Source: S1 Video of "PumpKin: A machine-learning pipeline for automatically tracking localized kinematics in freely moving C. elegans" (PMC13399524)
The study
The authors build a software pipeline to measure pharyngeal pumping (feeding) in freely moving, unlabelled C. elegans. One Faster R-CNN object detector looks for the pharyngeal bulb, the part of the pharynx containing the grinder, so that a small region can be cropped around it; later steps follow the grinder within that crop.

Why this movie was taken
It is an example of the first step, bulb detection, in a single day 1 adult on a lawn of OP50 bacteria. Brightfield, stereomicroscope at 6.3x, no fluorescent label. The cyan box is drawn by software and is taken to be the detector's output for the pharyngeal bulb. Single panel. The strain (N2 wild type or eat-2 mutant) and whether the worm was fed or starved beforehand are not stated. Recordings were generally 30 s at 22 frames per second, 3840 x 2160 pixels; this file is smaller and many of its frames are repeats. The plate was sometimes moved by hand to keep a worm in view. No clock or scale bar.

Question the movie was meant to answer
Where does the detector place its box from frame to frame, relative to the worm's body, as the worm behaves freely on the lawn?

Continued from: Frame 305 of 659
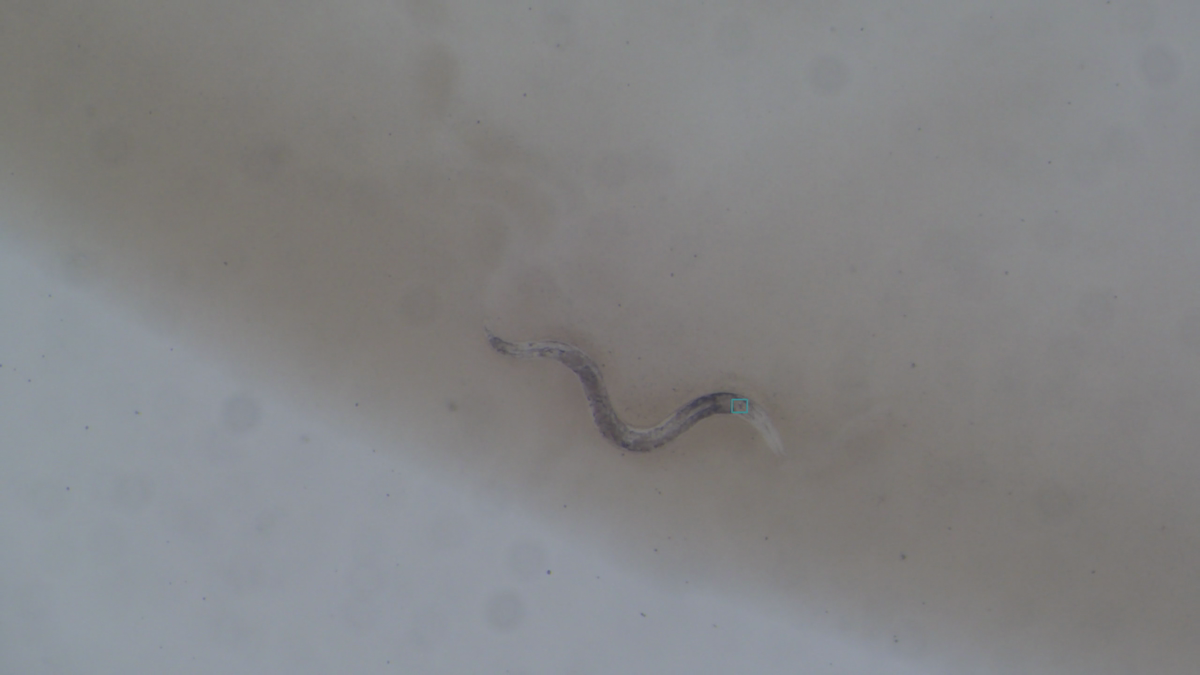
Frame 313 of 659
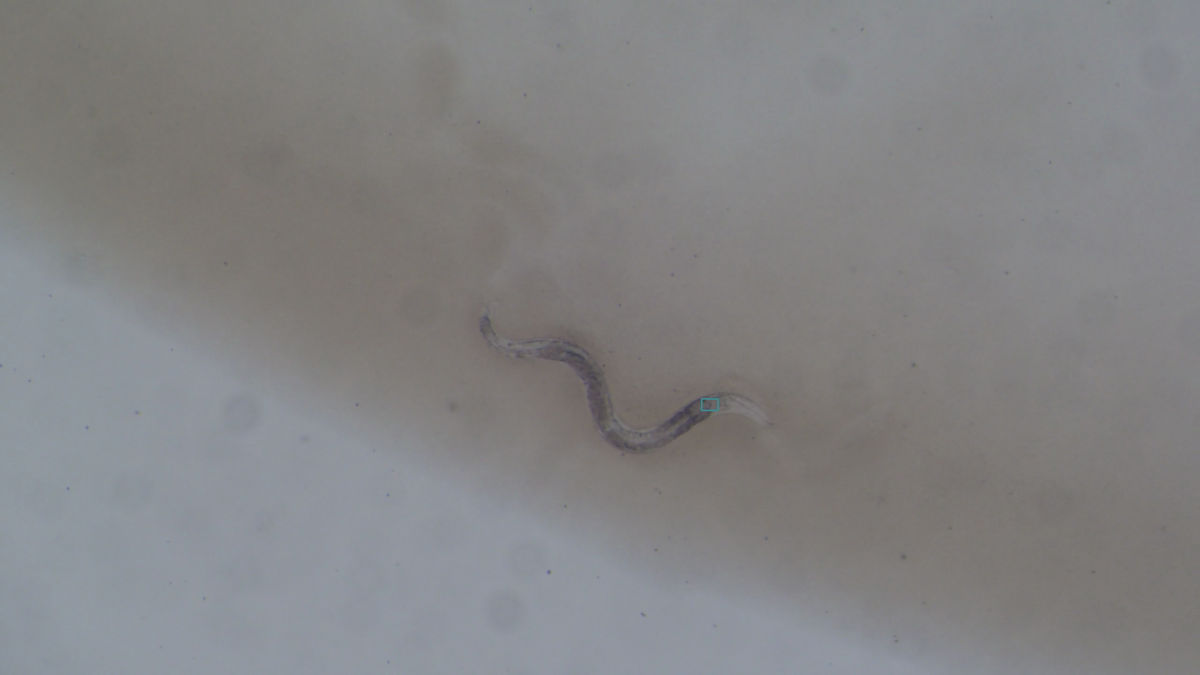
The worm's hesitant backing becomes a continuous, faster reversal. In only eight frames, neck and tail each retreat by a little under a tenth of a body length, about as far as in the whole previous interval. Movement is already under way by frame 308 and continues to frame 313, so the backward command circuit is probably now driving the body more strongly, with no visible trigger.

The tail swings sharply into the pale track it left while advancing, and the trunk's crest and trough barely shift on the lawn. This adds support for the body retracing its own furrow, although a tail-led reversal wave could still supply the thrust along that path. The head is drawn back over the crest that the neck held, and its downward curve opens out as it follows.

The box slides back with the head–intestine junction even at this higher speed, again matching the expected terminal bulb. The grinder's motion, and so pumping, remains unresolved.

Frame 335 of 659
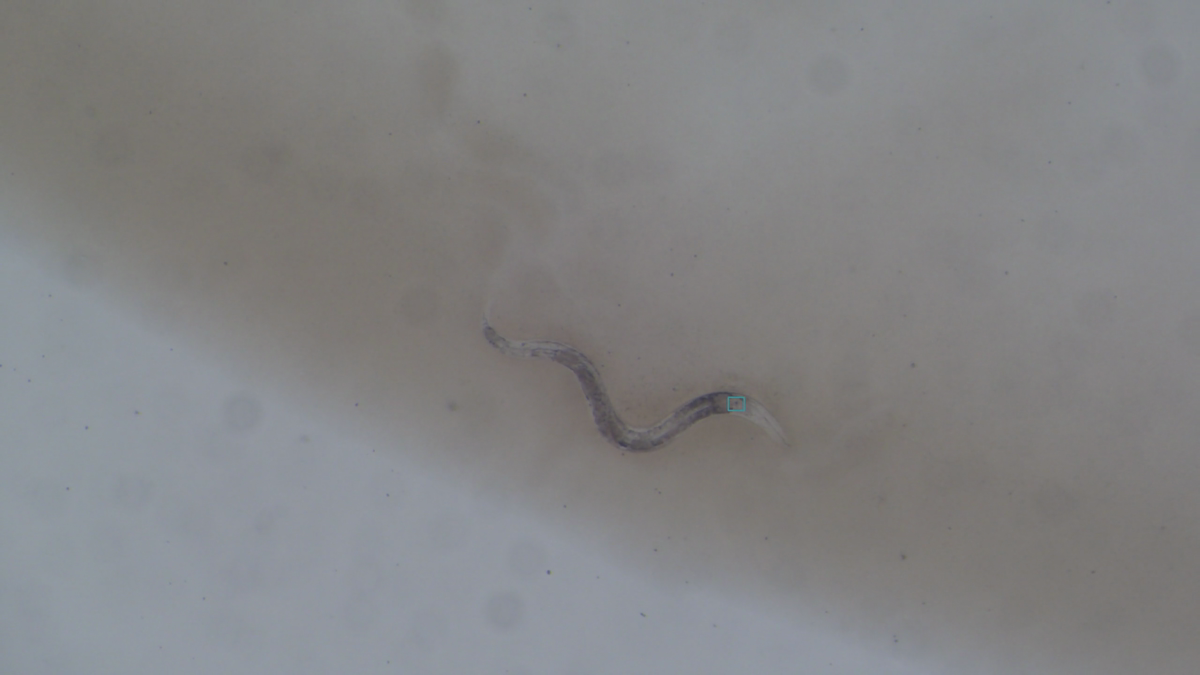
The worm ends its reversal and crawls forward again. It holds still for the first few frames to 317, creeps through 324, then speeds up, with its fastest step between 331 and 335. The neck gains a little under a tenth of a body length, regaining most of the ground lost in the last backward burst, while the tail follows by about half as much. With the crest and trough still fixed on the lawn, this is low-slip crawling. The forward circuit, which in other work includes AVB command neurons driving B-type motor neurons, has probably regained control; the cue is not visible.

The tail leaves a pale line behind it as it withdraws, which strengthens the furrow reading. The head first extends, then swings down over the crest as the neck advances, probably re-forming the next forward bend along the track it backed out of.

The box moves forward with the head–intestine junction, so it keeps to the expected terminal bulb through the change of direction. Pumping remains unresolved.

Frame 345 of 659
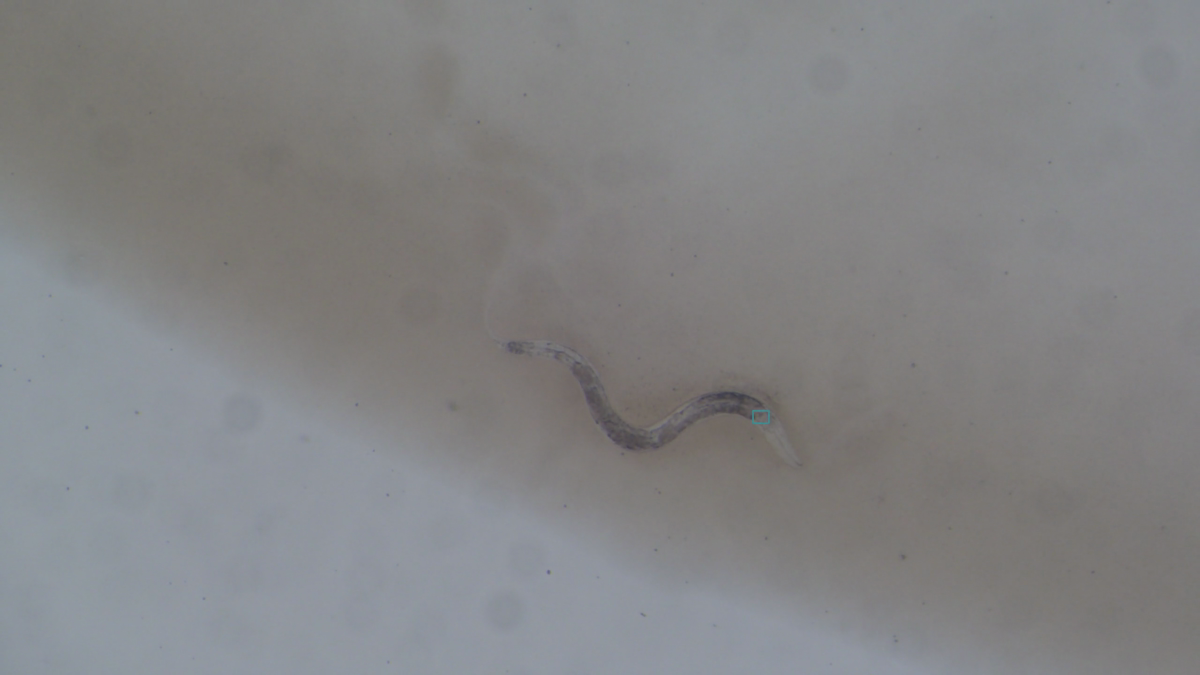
The worm carries on with its forward run, so the switch out of reversal is holding. Neck and tail each advance by about 6% of a body length. Most of that comes in one quick step between frames 337 and 343, after which the neck stops. The tail, which lagged earlier, now keeps pace with the neck, so thrust is moving the whole body. It rounds its bend and leaves a longer pale, curved furrow behind.

The head swings steeply down during the quick step, and its tip then eases slightly outward as progress ends. The neck follows it, and the dark front of the intestine now fills the crest that the neck occupied before, while crest and trough stay fixed on the lawn. The head is probably still leading the next bend, with muscle on its inner side contracting.

The box rounds the crest with the head–intestine junction and does not follow the nose's faster swing, which again fits the terminal bulb. Pumping remains unresolved.

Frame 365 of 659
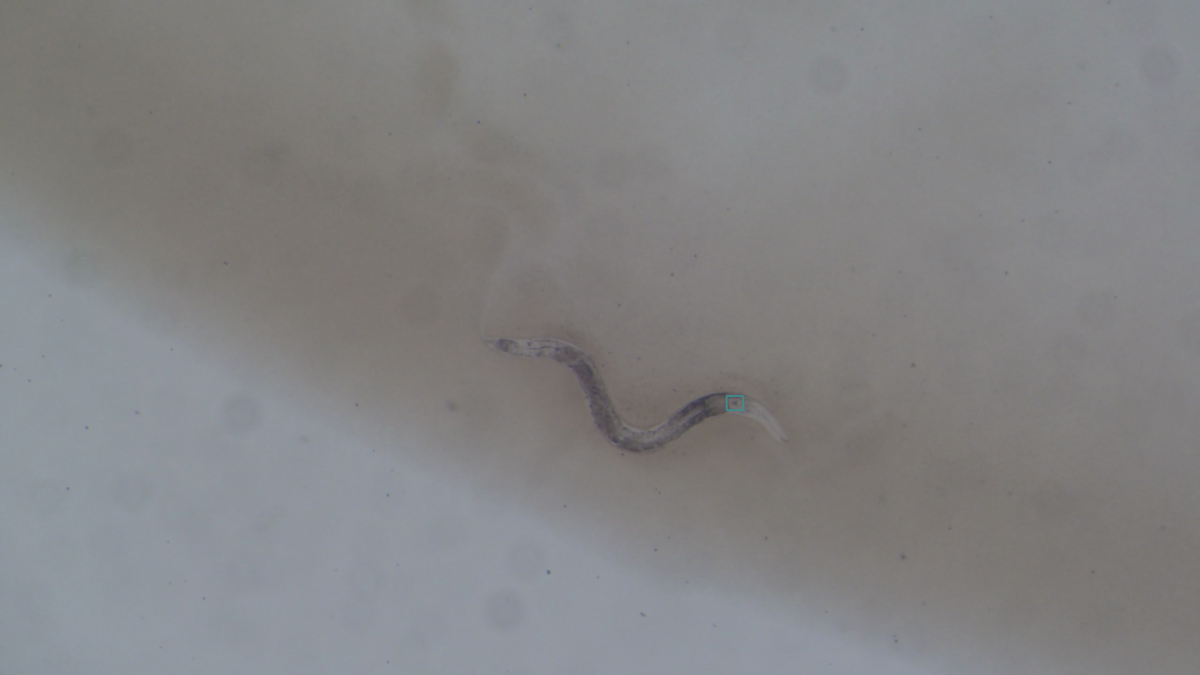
The worm breaks off its forward run and backs up again, so the forward drive I described as holding lasted only briefly. The neck slips back by frame 348, holds almost still with a slight forward drift to 358, then backs again by 362 and fastest at 365. It ends about 6% of a body length behind, while the tail retreats about half as far, re-entering the pale furrow it had just left. The main bends stay fixed on the lawn. Forward and backward command circuits are probably alternating, giving local dwelling on food rather than sustained travel; the trigger remains unseen.

The head curls more steeply inward during the lull, then opens outward as the neck is pulled back over the crest, so the forward bend it was leading does not develop.

The box retreats with the head–intestine junction, and the small dark grinder spot, seen inside it since the early crawl, is especially clear at 365. Its motion is too poorly resolved to show pumping.

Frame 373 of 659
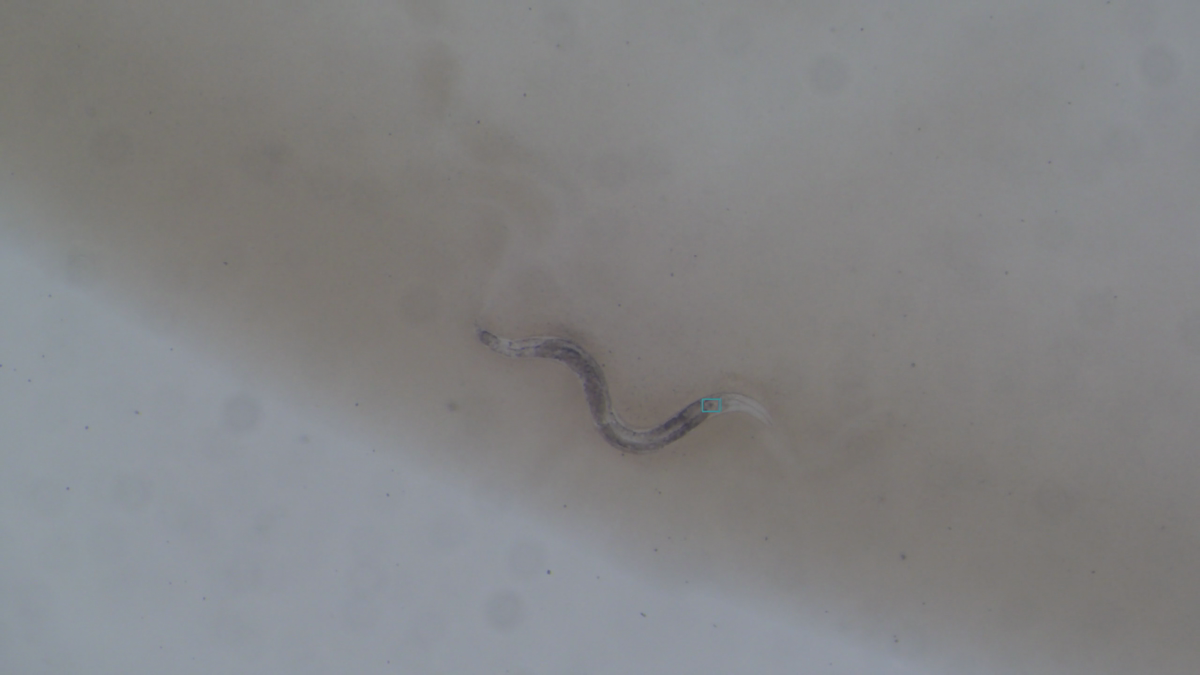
The worm's latest reversal develops into a steady whole-body retreat, extending the backing that began just before frame 365. The neck moves back by about 6% of a body length at a fairly even pace. The tail shifts little until frame 368, then turns up into the pale track it left earlier. The main trough stays nearly fixed on the lawn, so the trunk slides through existing bends with little slip. The backward command circuit probably remains active, with no visible trigger.

The head is drawn back over the crest, keeping its downward curve as the nose withdraws. A faint pale trace remains on the lawn where the nose lay, probably a groove in the bacteria, which again supports the worm retracing its own path.

The box retreats with the head–intestine junction, and the grinder spot inside it keeps its place in the body while the lawn slides past, as an internal structure must. Pumping remains unresolved.

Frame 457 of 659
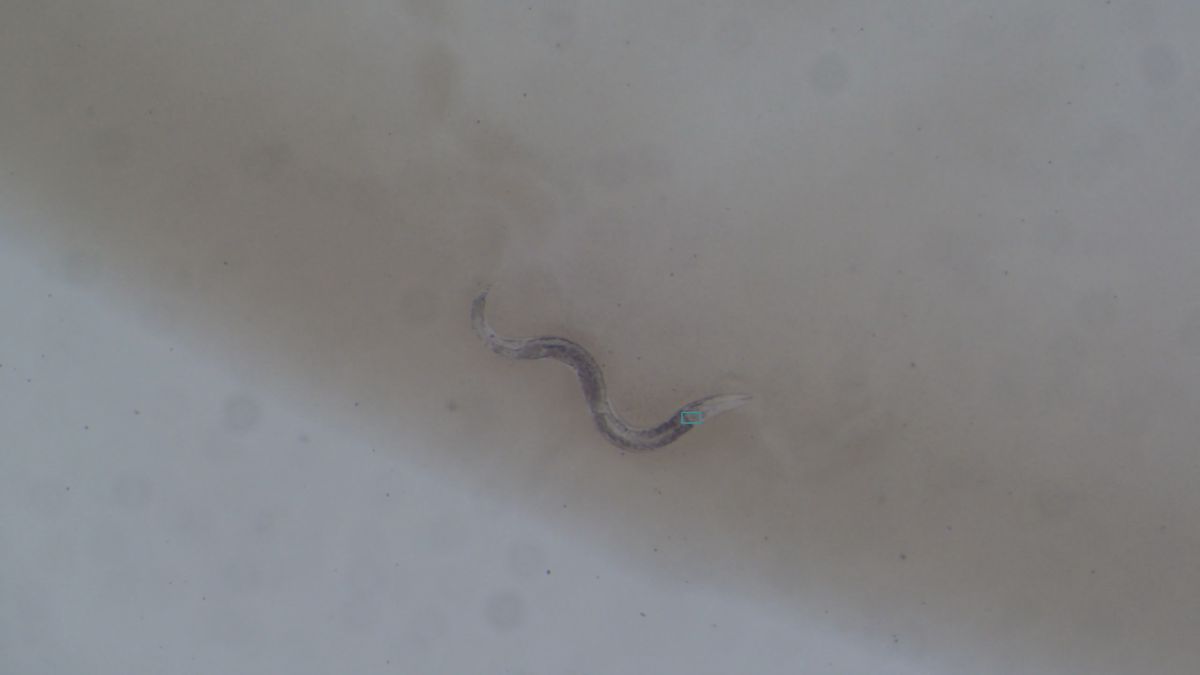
The worm's reversal runs on briefly, turns into dwelling, then resumes near the end. Neck and tail each back up by about another 4% of a body length to about frame 377, the tail sliding into its pale track. The neck and head then creep forward until about 423, slightly past where they were at frame 373, while the tail hardly moves, so the forward drift involves the front of the body without becoming a whole-body run. The neck slips back from about 425, pauses, and retreats fastest between about 447 and 457. It ends about 5–6% of a body length behind, and the tail about 7%. The backward drive is probably intermittent again.

The tail now turns steeply away from the trunk, while the older crest and trough hardly shift. This still fits retracing the furrow, though a tail-led reversal bend remains possible. The head has lost its earlier downward curve by 377 and is straighter on average, but the nose keeps probing: it tips up at 383, hooks down at 389 and curves down again at 425. Head muscle therefore stays active while the trunk dwells.

The box follows both drift and retreat along with the neck, as expected for the terminal bulb. Pumping remains unresolved.

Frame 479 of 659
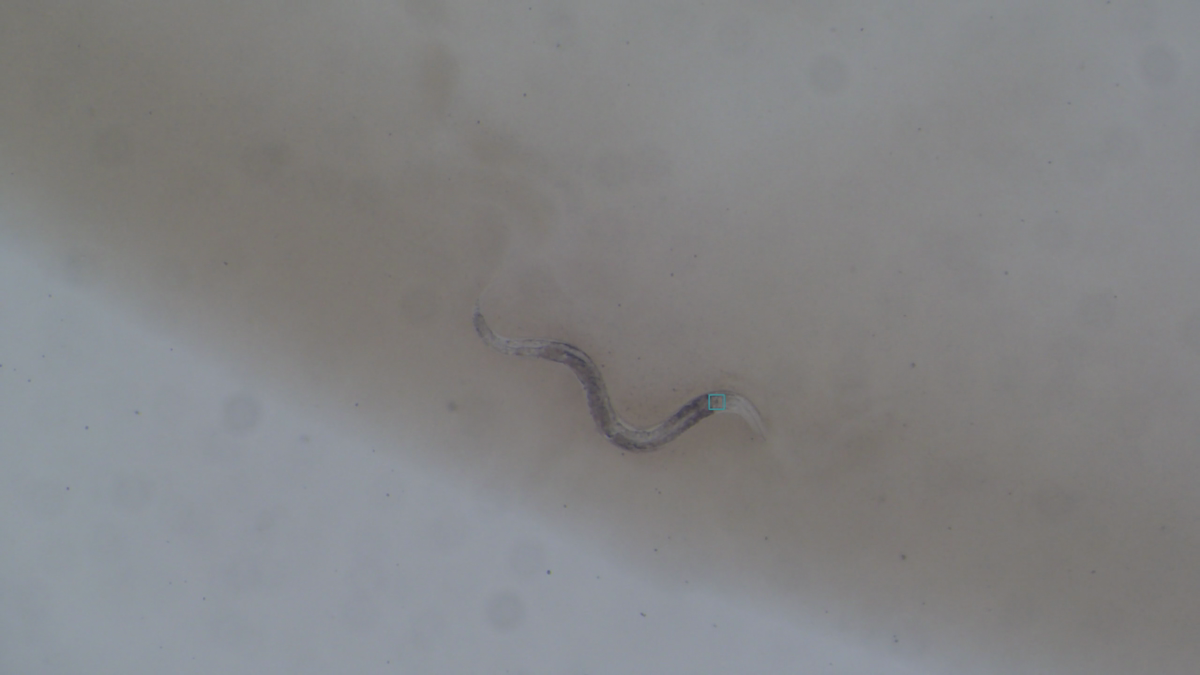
The worm switches out of reversal into a forward run. The head moves first: by frame 461 its nearly straight tip has begun to bend, while neck and tail have hardly shifted. The neck creeps to about frame 468, then speeds up through 479. It gains about 7% of a body length, recovering all of its last retreat, while the tail, which starts to move only after about 469, gains about half as much. The main trough stays nearly fixed on the lawn. The forward circuit has probably regained control, with head muscle on the inner side of the curve contracting to lead a new bend.

The nose swings down toward the pale trace left before the reversal, and the tail withdraws from its own pale track. Both suggest that the worm is re-entering its old furrow, which may help guide the bend.

The box advances with the head–intestine junction and becomes squarer as the neck rounds the crest, probably because the presumed bulb has changed orientation. The small grinder spot is visible inside it, but pumping remains unresolved.

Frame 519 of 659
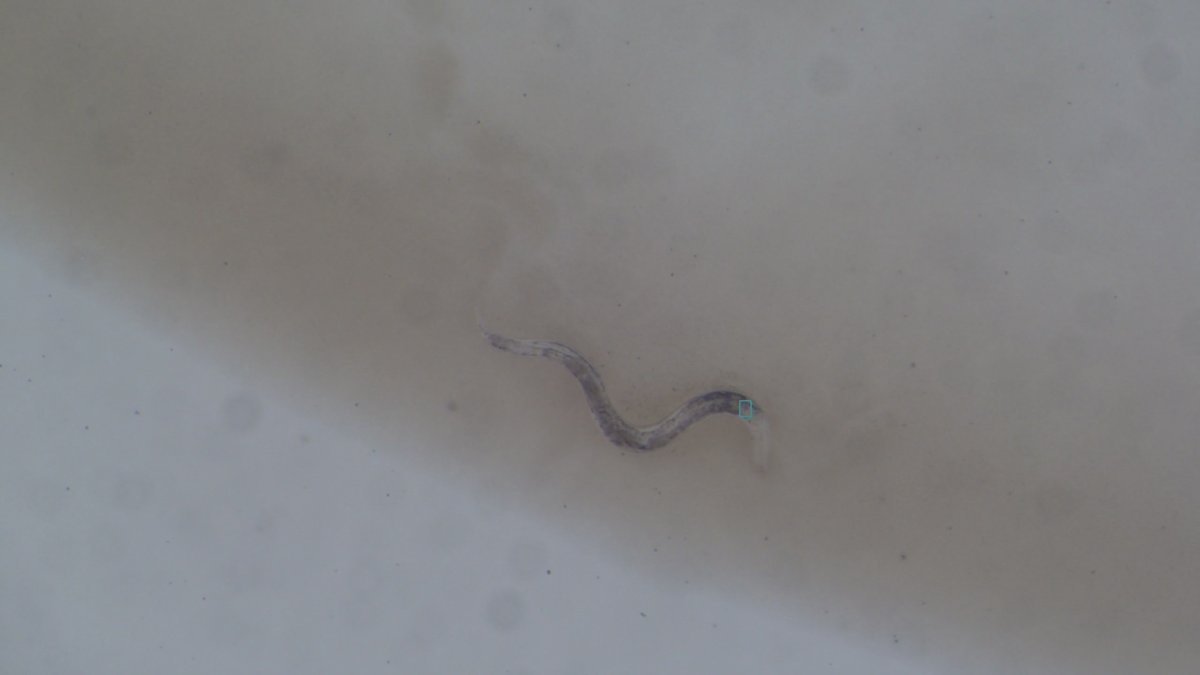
The worm keeps its forward run going, but in two steps separated by lulls, so this is slow stop-and-go crawling, with no reversal visible. It stays nearly still to frame 486, advances to about 499, almost parks to 512, then steps forward again by 519. Neck and tail each gain roughly 6–8% of a body length, while the main trough stays nearly fixed on the lawn. The forward circuit probably remains engaged but drives the body intermittently.

The head completes the turn it began at frame 479: it bends more steeply as the neck rounds the crest, then reaches out along the new direction by frame 519. The dark front of the intestine now fills that crest, so unlike the earlier interrupted attempt, this bend is being taken up by the trunk. The tail straightens as it leaves its curved furrow.

The box rounds the crest with the head–intestine junction and turns narrow and upright as the neck does, consistent with a reoriented terminal bulb. Pumping remains unresolved.

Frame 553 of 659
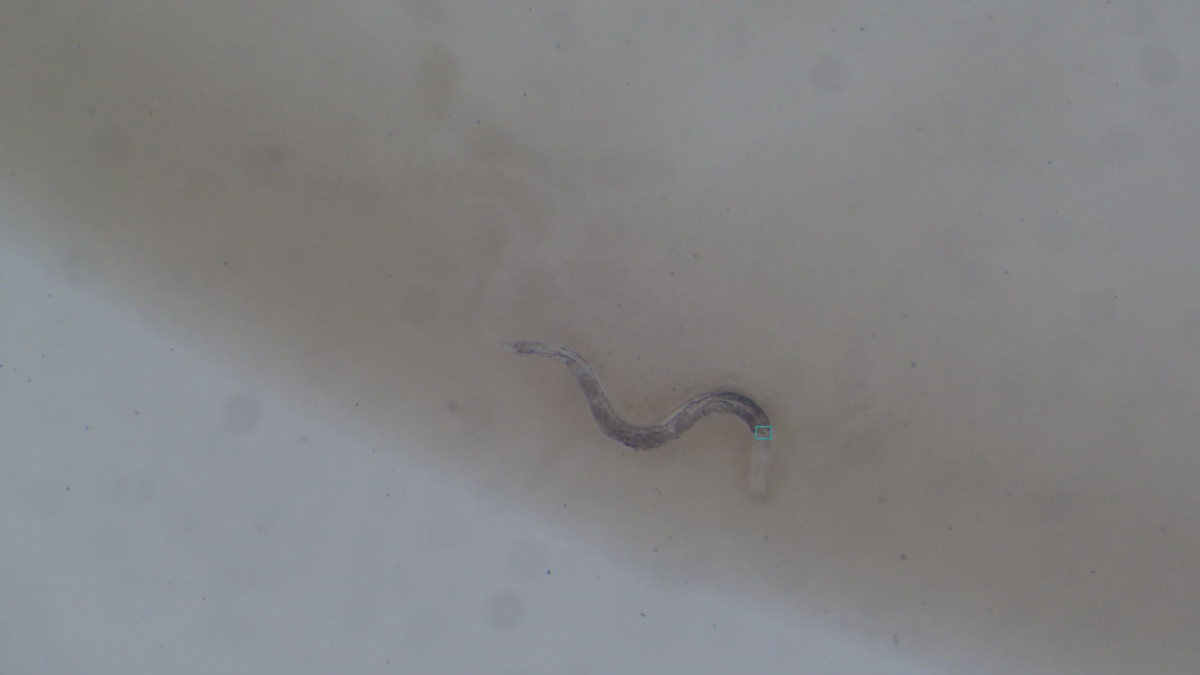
The worm extends its forward run in one quick step, then almost parks. It creeps until frame 530, and neck and tail advance together by 536. From there to 553 the trunk hardly gains more, with at most a slight easing back near 542. Neck and tail each gain about 6–8% of a body length while the main trough stays nearly fixed on the lawn, so the forward circuit is probably still driving the body in bursts.

The dark front of the intestine now passes over the crest and down its far side, confirming that the trunk is taking up the bend. During the lull the head curves gently inward by 547 and straightens by 553, probably a small exploratory bend. The nose now points toward the lawn border but is still within food.

The box keeps to the head–intestine junction, fitting the terminal bulb. It turns wider than tall from 536 although the neck is now more upright, so its proportions are not a reliable guide to bulb orientation, as I had suggested. Pumping remains unresolved.

